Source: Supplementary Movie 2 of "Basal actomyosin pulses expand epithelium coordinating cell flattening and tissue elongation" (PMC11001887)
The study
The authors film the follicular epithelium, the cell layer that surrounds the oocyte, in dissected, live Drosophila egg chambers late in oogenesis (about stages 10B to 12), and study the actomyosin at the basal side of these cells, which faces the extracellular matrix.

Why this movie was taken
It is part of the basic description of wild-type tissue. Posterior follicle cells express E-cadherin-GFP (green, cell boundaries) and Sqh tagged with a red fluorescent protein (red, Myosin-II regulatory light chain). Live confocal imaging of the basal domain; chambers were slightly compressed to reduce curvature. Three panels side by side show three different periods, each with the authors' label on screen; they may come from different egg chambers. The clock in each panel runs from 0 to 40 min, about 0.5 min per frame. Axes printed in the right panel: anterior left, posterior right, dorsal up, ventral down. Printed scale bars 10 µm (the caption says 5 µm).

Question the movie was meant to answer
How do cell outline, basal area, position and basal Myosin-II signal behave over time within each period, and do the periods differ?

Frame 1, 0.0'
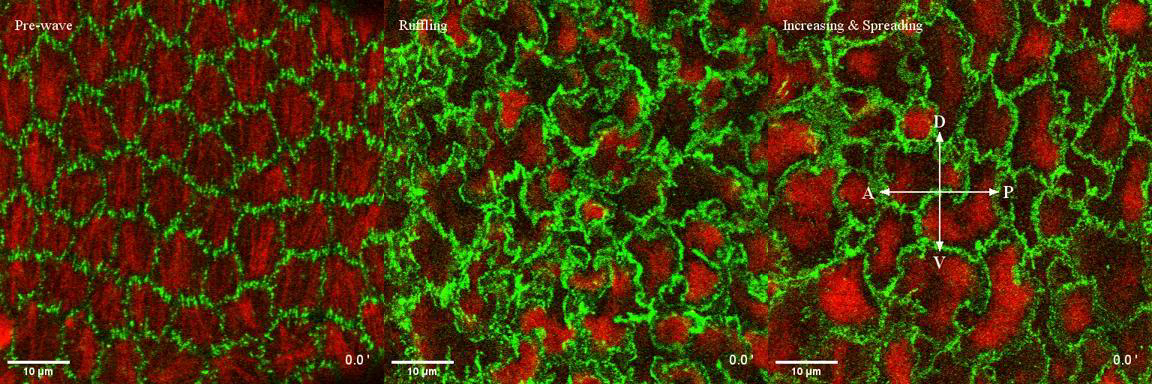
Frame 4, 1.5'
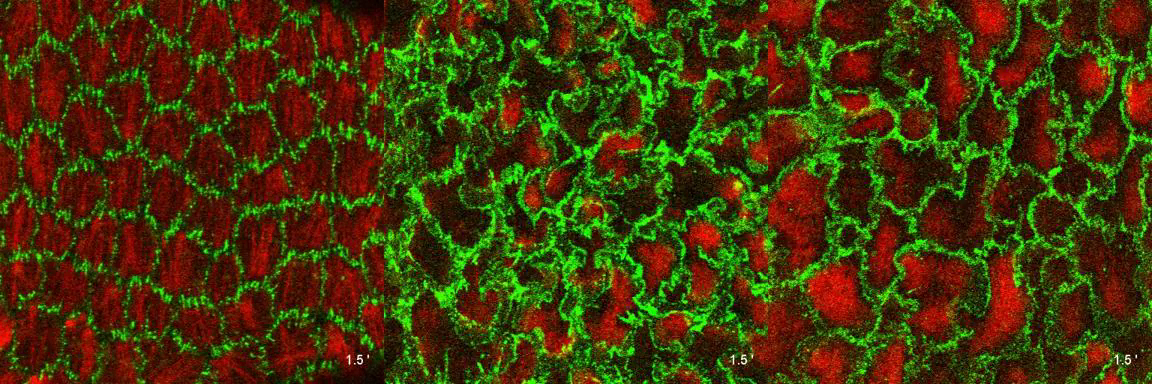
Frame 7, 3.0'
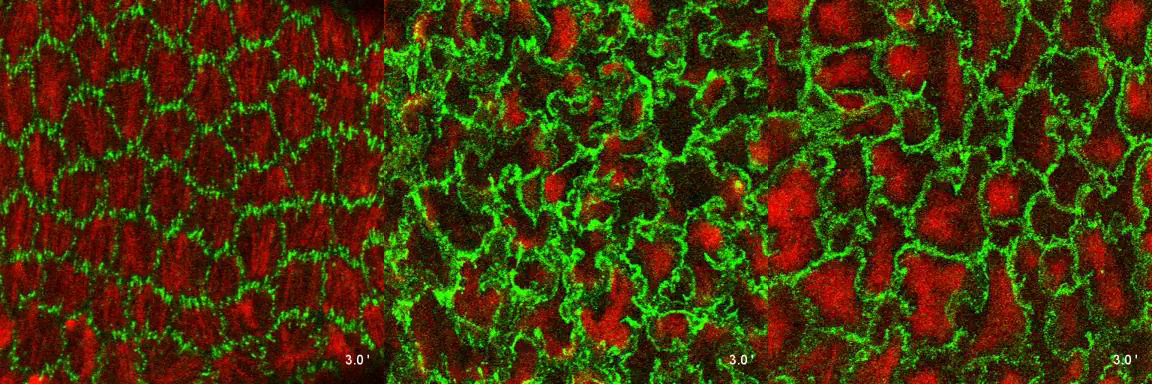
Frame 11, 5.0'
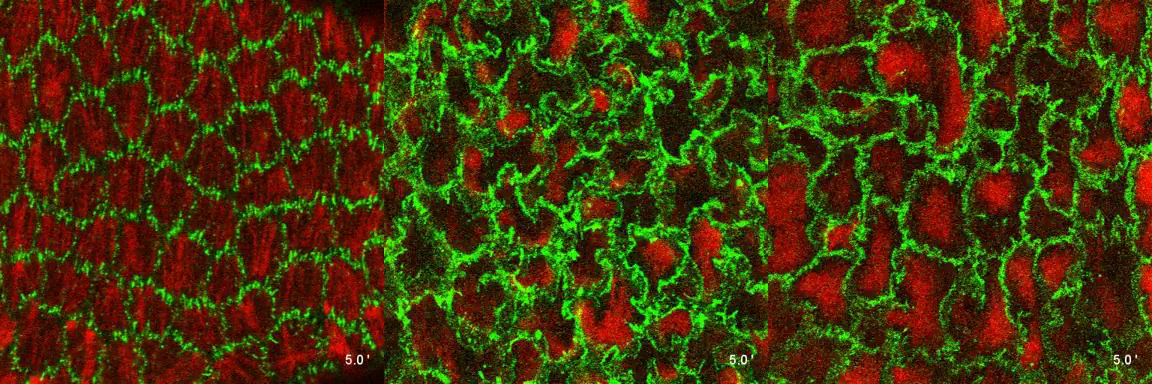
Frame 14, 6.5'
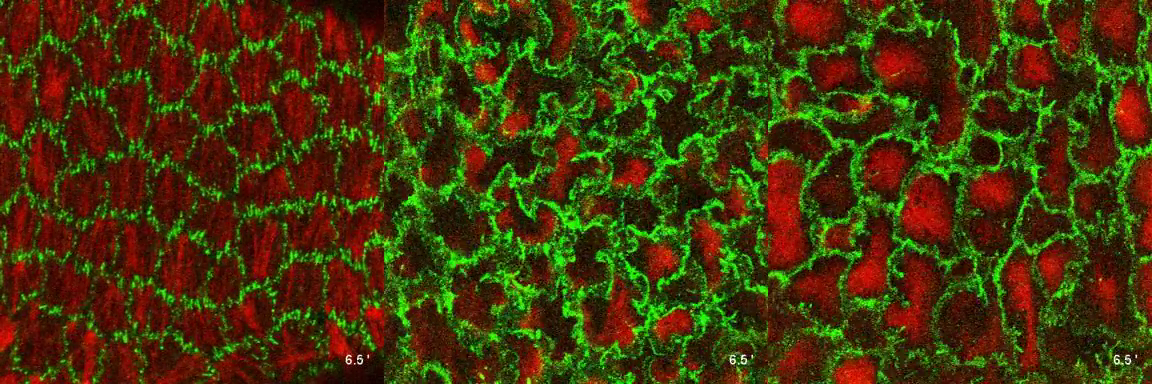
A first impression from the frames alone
The sheet stretches along one axis while Myosin-II pulses continue. Seen: the sheet lengthens by about a third along the anterior-posterior axis in 40 min, with almost no dorsal-ventral change. Cells on the anterior side move about 22 µm and those near the posterior about 13 µm, so this is strain and not only drift. The stretch is steady, while single cells load and unload Sqh every few minutes. Known: nurse cells dump their cytoplasm into the oocyte around stage 11, over tens of minutes. Inference: oocyte inflation may supply the stretch. Pulsing basal Myosin-II or leftover dorsal-ventral resistance would then set its direction, rather than each pulse resizing its own cell.

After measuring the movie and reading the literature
Egg-chamber sheet stretches lengthwhile myosin pulses in one field
In one filmed field of a late fly egg chamber the cell layer lengthens head-to-tail by about 40 per cent in 40 minutes while its myosin keeps pulsing; a second movie agrees and a third does not, and the source paper already reports this lengthening and that cell spreading needs the nurse cells to empty into the oocyte.

What could not be tested comes first. No nurse cells are in this panel, there is no depth information, and no dumping-blocked movie is supplied, so the cause of the stretch and what sets its direction are not tested in these pixels.

The observation itself holds. In the one increasing and spreading panel (1 of 1), the E-cadherin outlines stretch 1.40 to 1.43 along the anterior-posterior axis in 40 min (intervals 1.32-1.53), and 1.05 to 1.06 along dorsal-ventral. Pre-wave gives 1.01 and 1.00, ruffling 1.11 and 1.06. Displacements of about 21-27 µm anteriorly and 12-15 µm posteriorly agree with the reader. Myosin keeps pulsing with a period of roughly 7 min. Two details differ: the stretch is slow in the first ten minutes and fastest in the second ten, and cell outlines, unlike the tissue, also grow in height. A first PIV gave only 1.29, but it undershot drift visible by eye.

AP-dominant strain repeats in 1 of 2 wild-type movies. The posterior of Movie 4 gives +0.32 AP and +0.03 DV from 60 to 120 min, after -0.18 AP earlier. Movie 1 goes against it: from 88 to 150 min only 1 of 4 regions stretches more along AP than DV, and the posterior gives +0.09 AP and +0.16 DV. Anteriorward motion appears in 2 of 2.

Steady rolling of a curved surface would keep the number of cells in view constant, but it falls from about 57 to about 40. Flattening of the compressed chamber remains possible, and the disagreement of Movie 1 keeps that rival at 12%.

The cause offered by the reader is the paper's own. Fig 5 shows that singed mutant and RNAi cells nearly lose AP migration. Supplementary Fig 8 plots cell AP and DV length and one oocyte growing along AP. The text suggests the DV corset as a possible reason for direction and combines active migration with passive deformation. I put dumping as main driver here at 75%, on the paper's genetics. That pulses do not resize their own cells is neither supported nor refuted: the correlations are weak and mixed, and the paper's text reports a positive relation.

I opened Figs 1, 4, 5 and Supplementary Fig 8; Supplementary Figs 2 and 3 are known only from text. What is left as new is a tissue strain number for one field. The finding is real, already reported, and of low interest.

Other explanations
1) Curved surface, rolling or progressive flattening under the coverslip: 12% as main cause. Steady rolling should keep fixed-frame density constant, yet the count falls about 30%. For it: chambers were slightly compressed, there is no z data, and strain in Movie 1 varies in sign between regions. The 3D test could not be run. 2) Active anterior crawling alone, without inflation: 8%. Against it, migration is nearly lost in singed chambers; for a contribution, Rac1DN/Rho1DN effects. 3) Tracking or codec artefact: 1%; two lags agree and pre-wave gives 1.01. 4) Other or mixed with no main driver: 4%.

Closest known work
Nearest paper opened: PMC11001887 (source). Same tissue, stage and movie; reports AP elongation of cells and oocyte, anterior migration, pulsing myosin, loss of spreading when dumping is blocked, and the DV corset idea. Left as new: only a tissue-level strain number for one panel. PMC7174421 (opened by keyword only, no matching passage): abstract reports a DV-polarised basal supracellular actin network driving egg chamber extension. Abstracts only, not opened: PMC7961075 (molecular corsets review) and PMC5399299 (basal myosin oscillation and elongation); PMC5868995 (mechanical strain in follicular epithelium and Yki), a check.

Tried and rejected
FFT PIV: biased toward zero displacement, replaced by NCC. ILK optical flow and a larger NCC scan returned no output. Whole-field PIV of Movies 1, 4, 5, 6, which gave no consistent AP stretch in WT (Movie 1 -0.05 AP at 88-120 min and +0.03 at 120-150 min; Movie 4 -0.03 at 60-90 min and +0.06 at 90-120 min), and local PIV of Movie 1 (posterior AP 0.18, DV 0.16 over the whole movie): same bias and coarse time step, superseded by NCC for Movies 1 and 4, but the results went against the claim and are listed for that reason. Watershed cell sizes: not used as strain. Pulse-strain correlation: too weak to decide.

